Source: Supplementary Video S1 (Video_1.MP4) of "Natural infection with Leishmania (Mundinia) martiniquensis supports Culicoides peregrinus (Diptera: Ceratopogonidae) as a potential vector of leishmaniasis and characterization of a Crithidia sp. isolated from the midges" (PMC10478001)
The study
The authors light-trapped wild biting midges (Culicoides) at two sites in southern Thailand, one of them in an area where leishmaniasis is endemic. They dissected the guts of females, looked for trypanosomatids (single-celled flagellates, the family that includes Leishmania) by microscopy, and used DNA sequencing and culture to identify what they found.

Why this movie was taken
It is part of the direct microscopic examination of freshly dissected guts. The midge is a female Culicoides peregrinus, insect code KP10, from a mixed farm of chickens, goats and cattle at Khuan Phang. The whole gut was placed in sterile PBS under a coverslip and viewed by light microscopy at 400x. No stain or fluorescent marker is described for this live preparation, so the colour reports nothing specific. If the file match is right, the area filmed is in the foregut. Single view; no printed clock or scale bar, and frame interval and scale are not stated.

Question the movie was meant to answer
Are there live, moving flagellates in this part of the gut, and if so, how do they move?

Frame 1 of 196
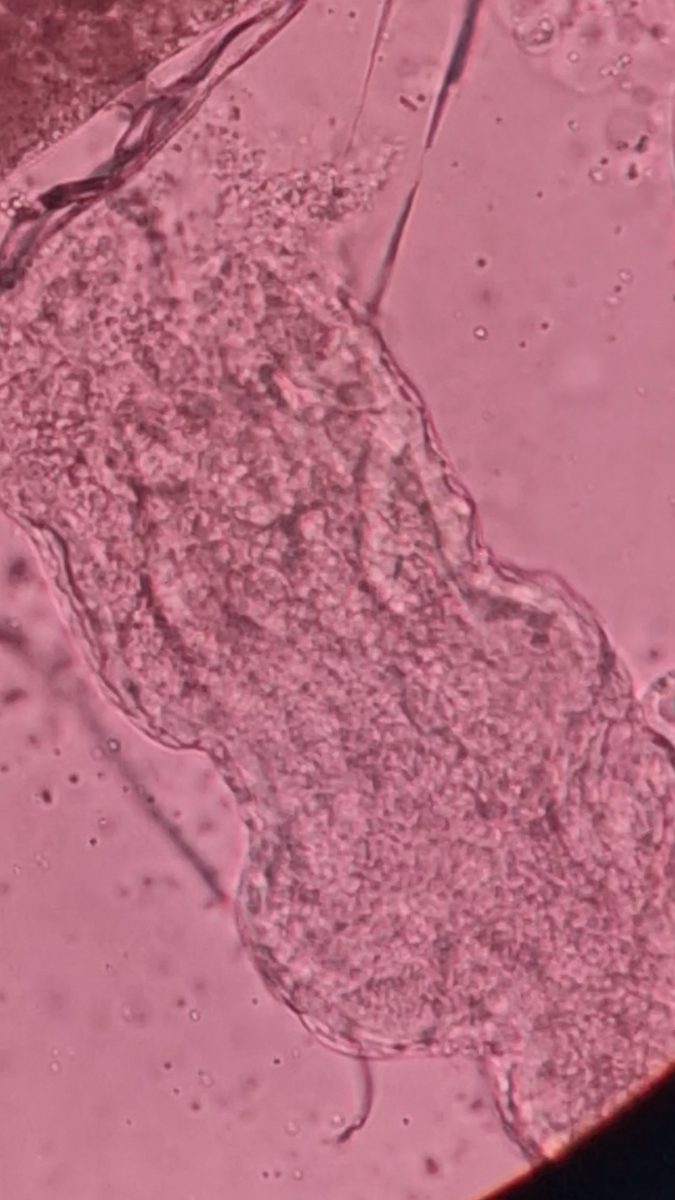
The organ here is a length of freshly dissected midge gut, probably foregut if the file match is right: a thin, flexible tube pinched into shallow lobes, as insect gut often is where muscle bands constrict it. In a living female, the foregut carries sugar and blood inward to the midgut. Trypanosomatids swallowed with a meal must survive digestion and avoid being expelled; in sand flies and experimentally infected midges, Leishmania moves forward and colonises the region around the stomodeal valve, where free forms swim by flagellar beating and others anchor by the flagellum to the cuticle lining. That position favours transmission at the next bite, so living flagellates here would matter, though they alone would not prove that the midge is a vector.

At this moment the wall is continuous along much of both sides, while the lumen appears packed with fine, granular to short elongate material. At one end the outline is lost and similar particles extend into the saline, suggesting the gut was torn in dissection and is leaking its contents. The texture fits a dense flagellate population, but gut cells, food residue or microbes could look similar. No flagellum can be resolved with confidence, and one frame cannot show beating, so viability remains open.

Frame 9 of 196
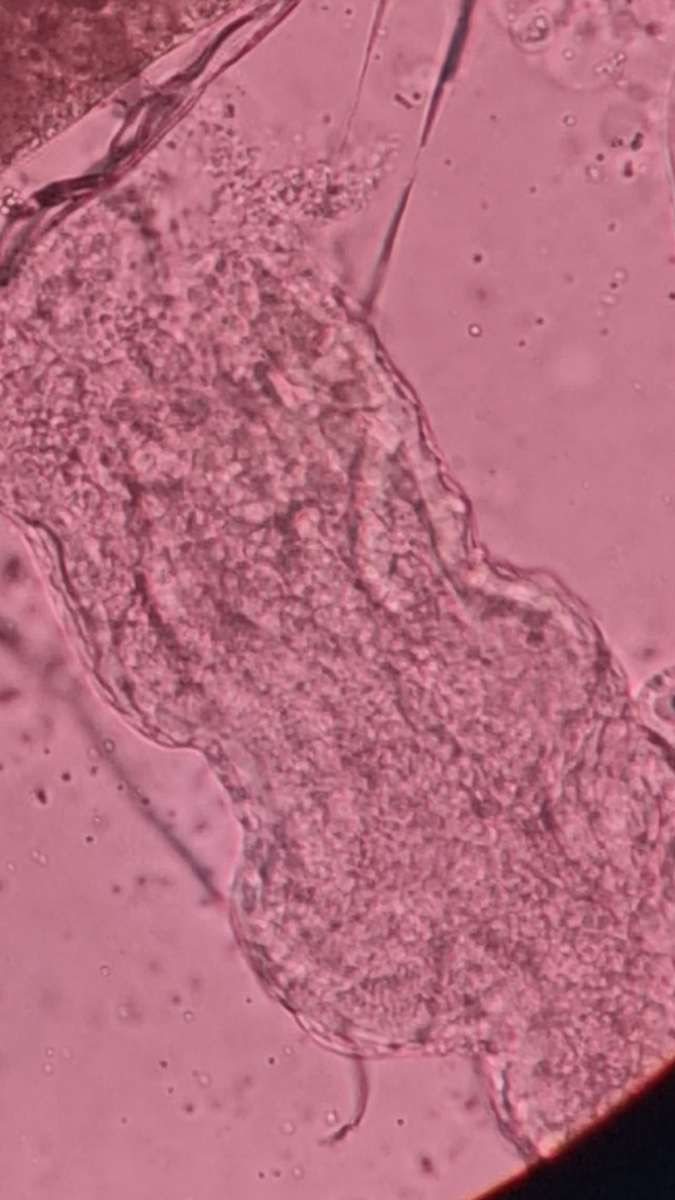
The gut wall is quiet, but not everything inside it is. Its lobes and constrictions keep their shape, so there is no peristalsis, and the material at the frayed end does not stream outward. The slight shift shared by gut, strands and debris is mostly the view moving, because the dark edge of the microscope field shifts with them.

Between the internal folds of the half nearer the frayed end, two small pockets behave differently. Their fine grains and dark lines change arrangement within a few frames, about six times more than the surrounding gut, where every grain keeps its place. The larger pocket lies beside the pale fold and spans roughly a seventh of the gut's width. Confined flagellates wriggling in place would produce such a restless spot. So would loose granules jiggled passively by thermal motion in a fluid-filled space, such as a swollen cell. No flagellum can be made out, so the pockets show motion of contents, not yet life.

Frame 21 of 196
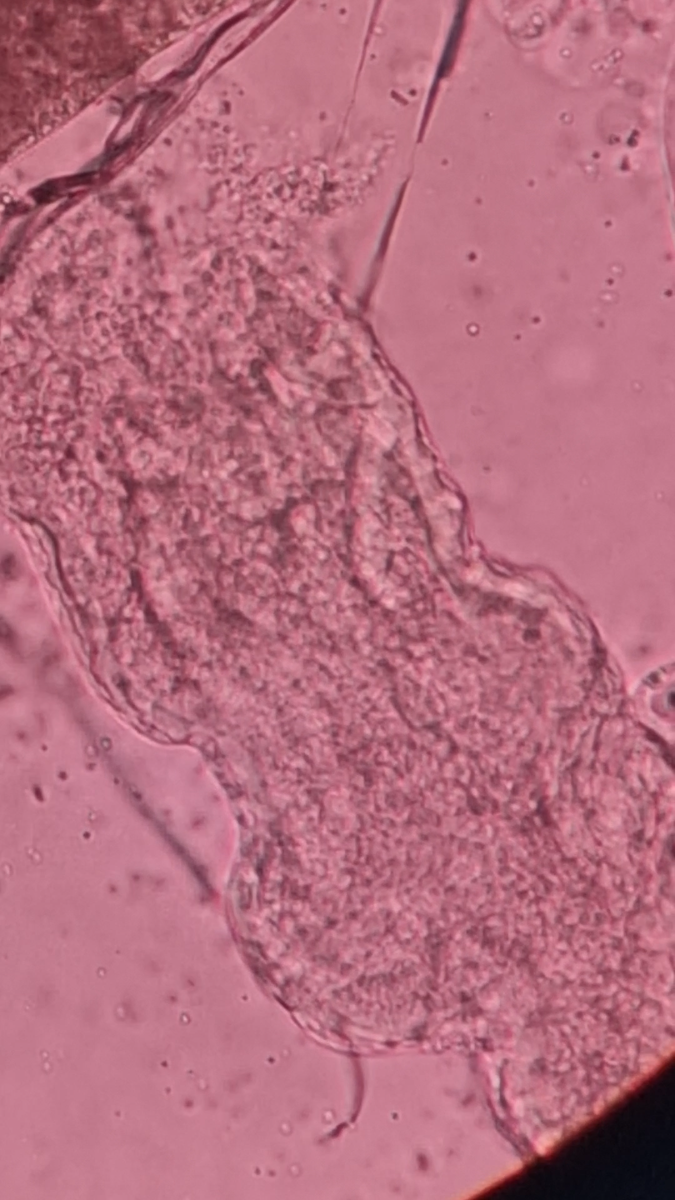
The contents of the pocket beside the pale fold keep rearranging while the gut around it stays slack. Around frames 10-14 a pale-rimmed loop takes shape at the pocket's edge next to the fold, a dark angular patch then forms beneath it, and by frame 18 both have blurred into other shapes. The fold and the rounded bodies bordering the pocket do not move, so a focus change is a poor explanation. A slender flagellate curling in a confined space could look like this, but so could several loose grains passing one another; the outline cannot be followed as a single body.

At the frayed end, the loose grain clusters keep the same arrangement, and no body leaves or crosses the gaps between them. This weighs against fast, free-swimming flagellates there, but not against attached or confined ones: in sand flies, Leishmania haptomonads are fixed by the flagellum and barely travel. The grains here look rounder and coarser than the finer texture in the far lobe, so they may be gut cells or food residue.

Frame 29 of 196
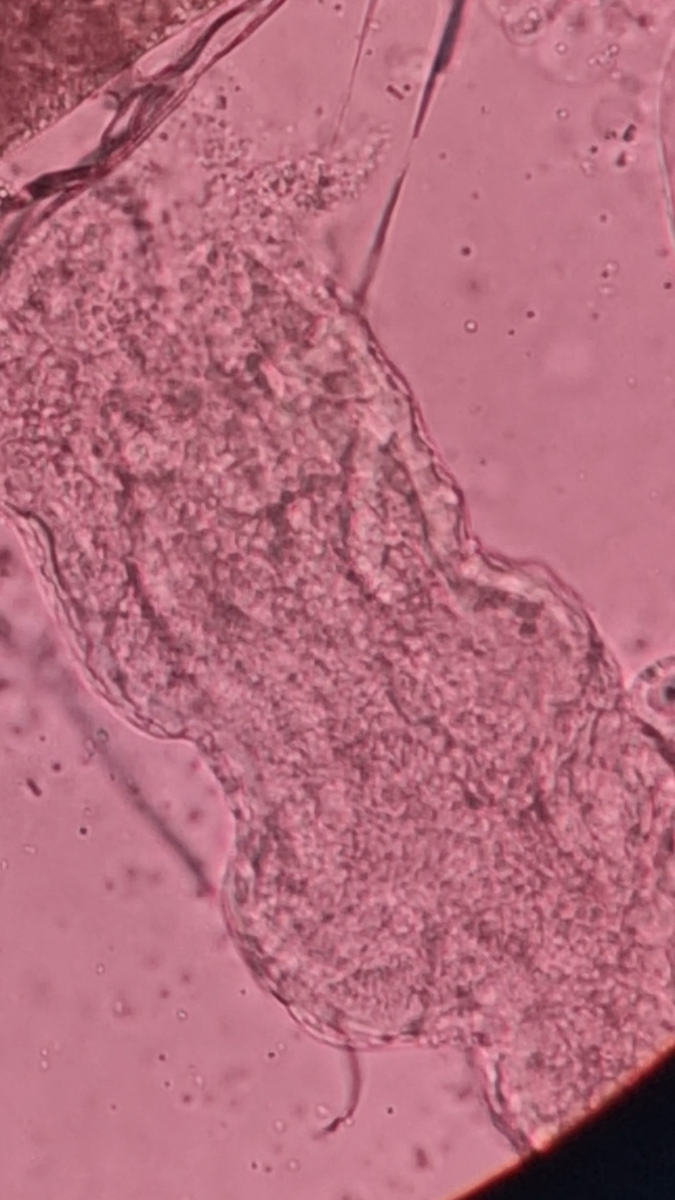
Movement in the gut stays confined to the same small pockets. In the one beside the pale fold, a dark line lies across the pocket early in the interval, then breaks up and sags to one side. In its neighbour, a small dark-rimmed ring stands out at the end. The contents are therefore free to shift within a space whose walls stay put, as crowded flagellates or loose granules in fluid could.

Elsewhere nothing moves on its own. The wall keeps its constrictions, and at the frayed end the same rounded bodies, folds and loose grain clusters stay beside the same neighbours. Vigorously swimming trypanosomatids in a dense crowd would be expected to jostle that material, so most of this end is probably passive, and some of the coarse grain may be gut epithelium seen through the wall. The first note's description of a packed lumen was therefore too firm.

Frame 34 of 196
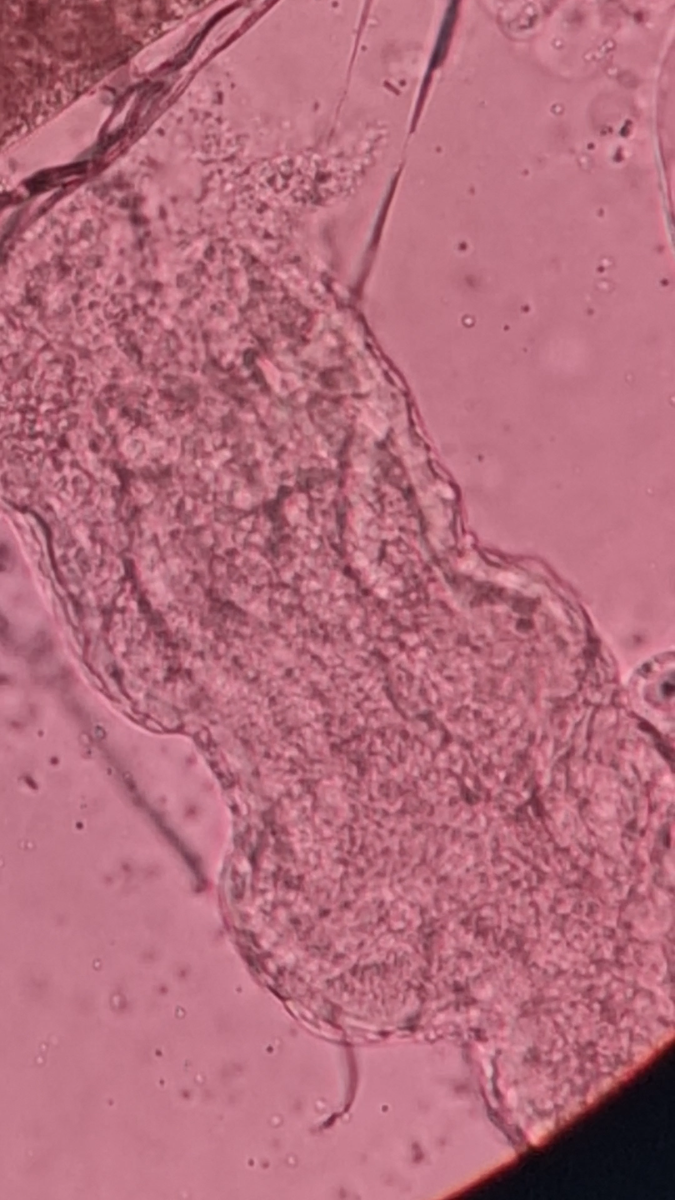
The contents of the pockets between the folds keep shifting; the small ring seen in one of them breaks up within these few frames. The wall does not contract, and the frayed end keeps its arrangement.

The surrounding saline supplies the control. Its isolated specks do not share a direction, so there is no appreciable current under the coverslip. Nor are they still: each wanders by less than its own width, its own way, as small particles do when water molecules buffet them. None swims. This matters for the pockets, because grains there step no farther from frame to frame than these lifeless specks. Thermal jiggling in fluid could therefore account for the pocket motion without any beating flagellum. Motion would have to be faster than that, directed, or clearly a bending body before it could be credited to a living parasite. Flagellates confined or attached inside the gut remain possible.

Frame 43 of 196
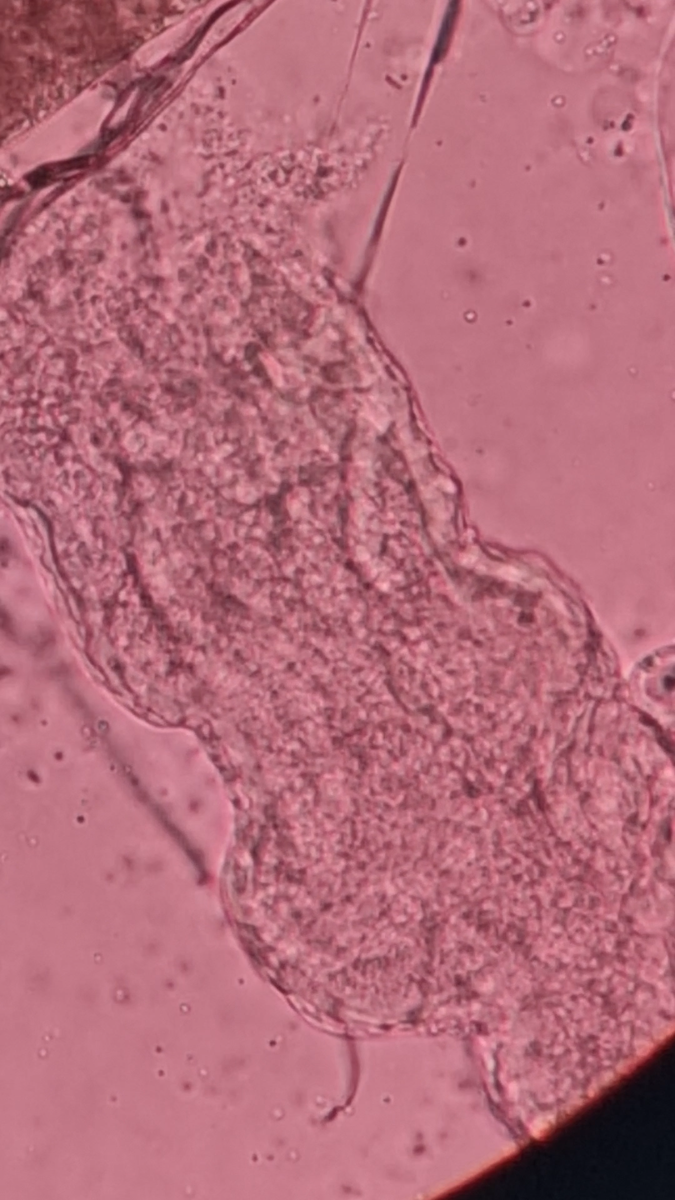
The restless spots are more numerous than the two pockets between the folds. A rounded pocket nearer the place where the side wall fades from view also keeps rearranging: curved dark lines shift inside it while its outline and its neighbours stay fixed. The pocket beside the pale fold fills with a finer, darker mottle whose pattern differs from frame to frame.

The rounded bodies and folds around these pockets keep their outlines and neighbours, which fits cells still held together in epithelium, or settled residue. Movement thus occurs only where contents have room, inside small, separate spaces. Flagellates shut in such spaces would wriggle without travelling; granules inside swollen or dying gut cells would dance in much the same way. No body can be followed through a bend, and flagella are hard to resolve at this magnification, so the two cannot be separated. Nothing passes from one pocket to another.

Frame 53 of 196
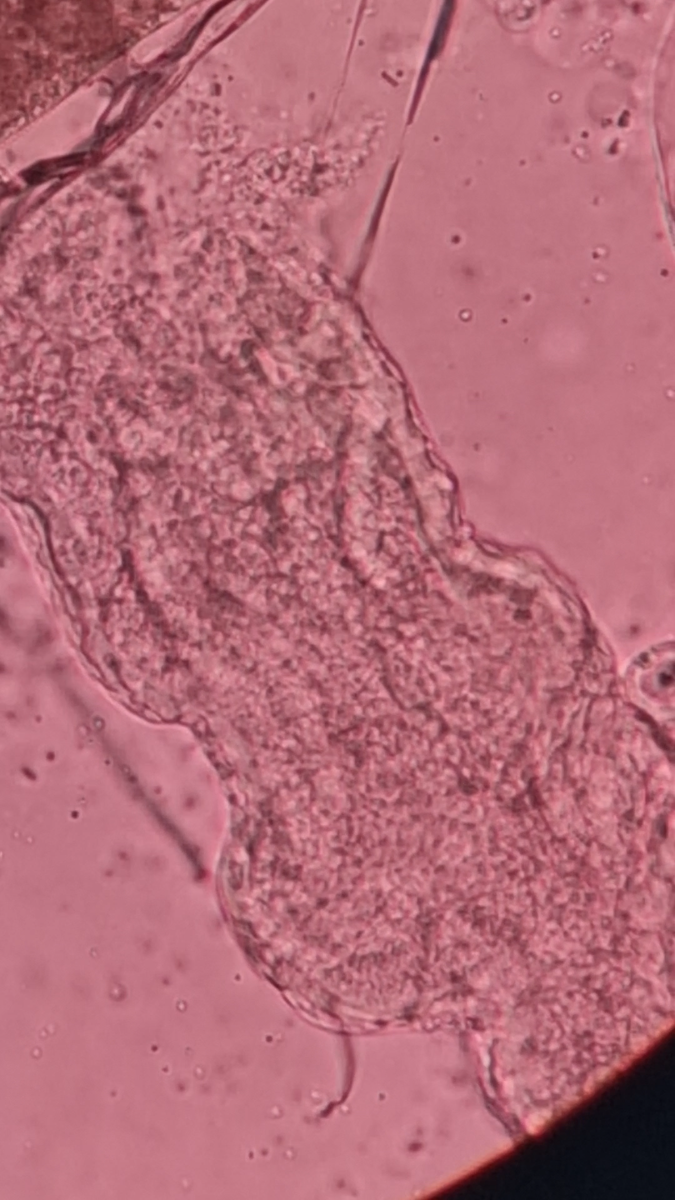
The farther lobe holds a patch that looks organised but does not move. Just inside its rounded wall, short, slender elements lie side by side in comb-like rows, unlike the rounded grains at the frayed end. In sand flies, Leishmania haptomonads crowd on the stomodeal valve, fixed to its cuticle by the flagellum [PMC10195081], which could look like this. Rows of cuticular spines or striated gut muscle could too. The rows change hardly more than the quiet gut beside them, so there is no sign of wriggling; a rigid host structure needs no further explanation, whereas attached cells would have to be nearly still.

Movement is found instead in the pockets between the folds. In the one farther from the pale fold, bright and dark spots exchange places through the interval, and another small spot near the frayed end shifts strongly. These changes stay local while their surroundings hold. Live flagellates and thermally jiggling granules both remain possible, and no swimmer enters the saline.

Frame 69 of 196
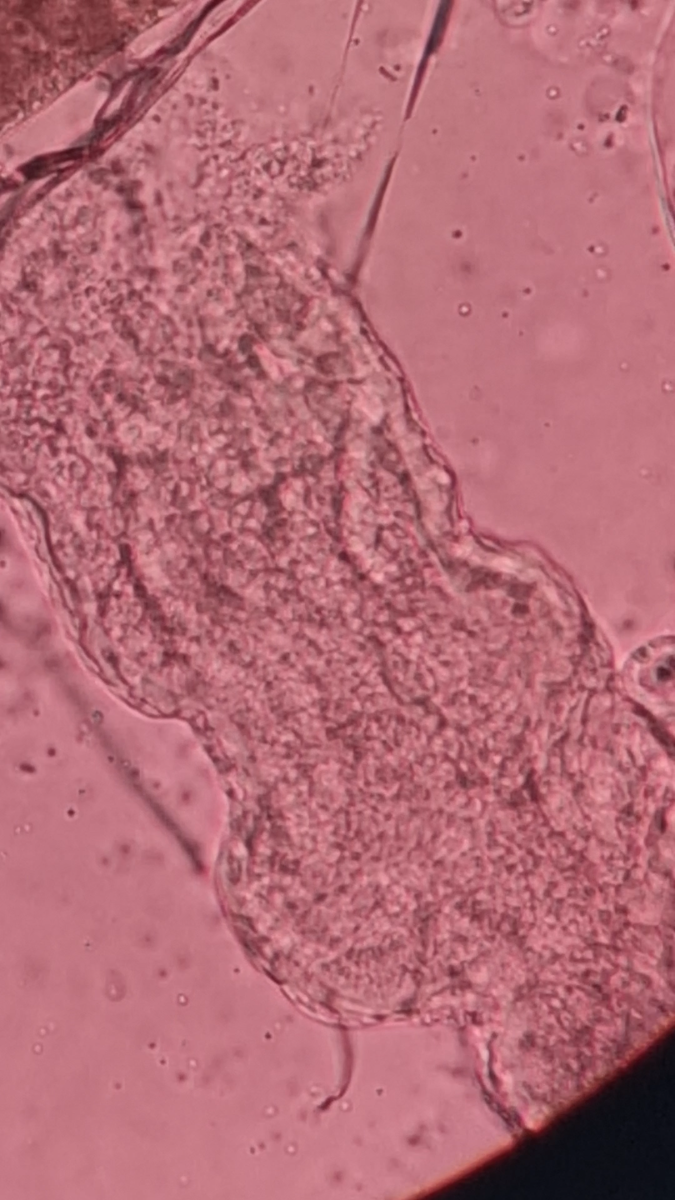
The pockets between the internal folds still hold the only convincing motion. In the pocket farther from the pale fold, a dark bar appears between two bright spots by frames 66-68 and is gone a frame or so later. In its partner, thin curved lines shift within an unmoving outline. A slender flagellate turning on the spot would fit, though so would loose grains moving in and out of focus.

Beyond the last constriction, the contents look darker and more closely textured by the end. That segment lies against the edge of the field, and the wall beside it changes contrast a little at the same time, as the view shifts. An optical change at the field edge therefore explains the darkening at least as well as moving contents.

The comb-like patch in the neighbouring lobe keeps its place and row order. That fits attached cells whose bases stay fixed, but equally cuticular spines or muscle striations. The gut does not contract, and no swimmer appears in the saline.

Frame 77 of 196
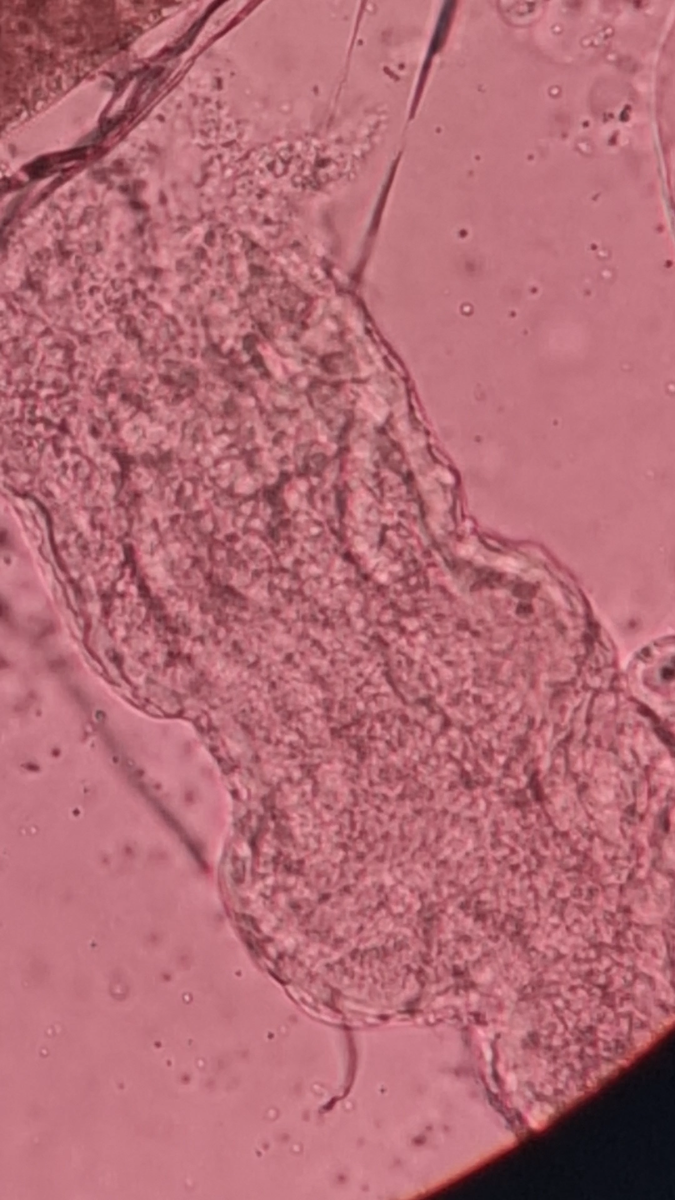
The pocket farther from the pale fold is at its busiest so far. Thin dark lines run slantwise across it around frames 71-74, then break up, while the bright bodies bordering it hold their places. The change here is about ten times that in the quiet gut. Slender, moving elements in a confined space are what trypanosomatids would offer, but no line can be followed as one body, and grains passing through focus can join briefly into lines.

Beyond the last constriction, the dark, finely textured mass coarsens again late in the interval. Its bodies have not been repacked: by frame 76 the pattern closely matches that at frame 64, before the darkening was complete. Contents stirred by flagella would not be expected to return to the same arrangement, so a change in the optics at the edge of the field is the better explanation. The gut stays slack, the comb-like patch is still, and no swimmer appears in the saline.

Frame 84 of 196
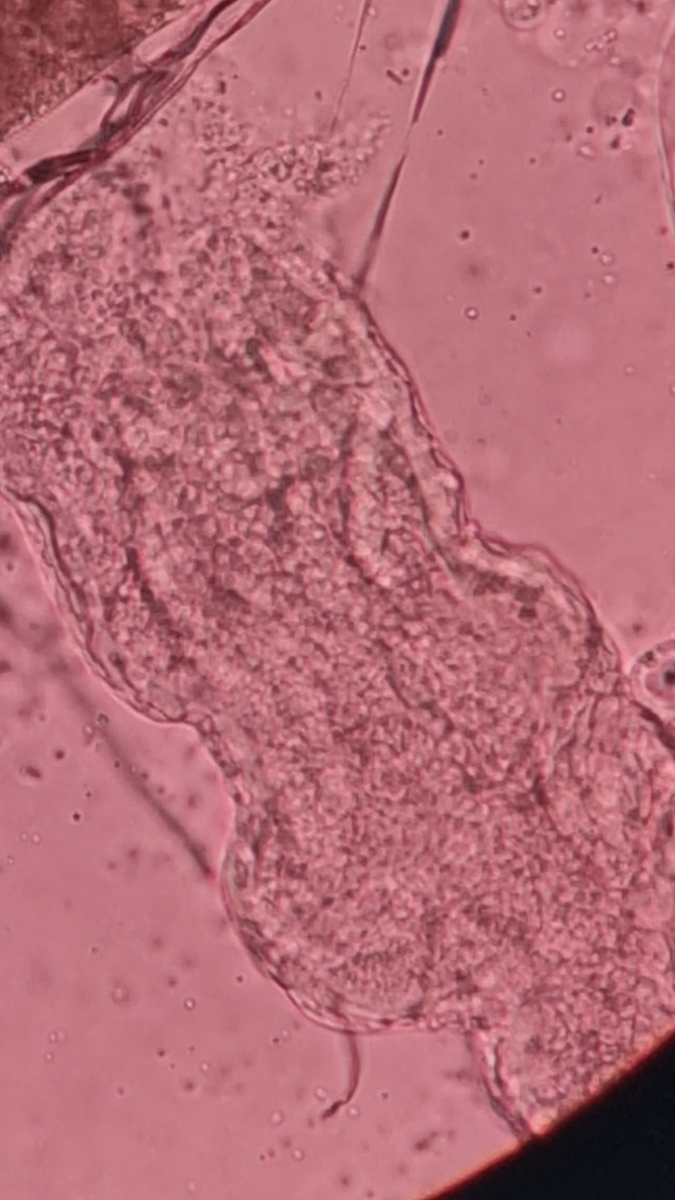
The segment beyond the last constriction has returned to its earlier appearance, which argues against moving contents there. By frame 84 its short, dark bodies lie in nearly the same pattern as at frame 53, before it darkened. Living flagellates jostling in a confined lumen would have scrambled that pattern; bodies that return to the same places were probably never displaced, and only their contrast changed as the view shifted at the edge of the field. The activity suggested there at frames 69 and 77 should be withdrawn.

The pockets between the folds behave differently. Curved dark lines and bright grains keep changing inside the one beside the pale fold, and neither pocket goes back to a former pattern. Real movement of loose contents is therefore likely in the pockets, whether driven by flagella or only thermal. The gut wall stays slack, the comb-like patch is unchanged, and no swimmer appears in the saline.

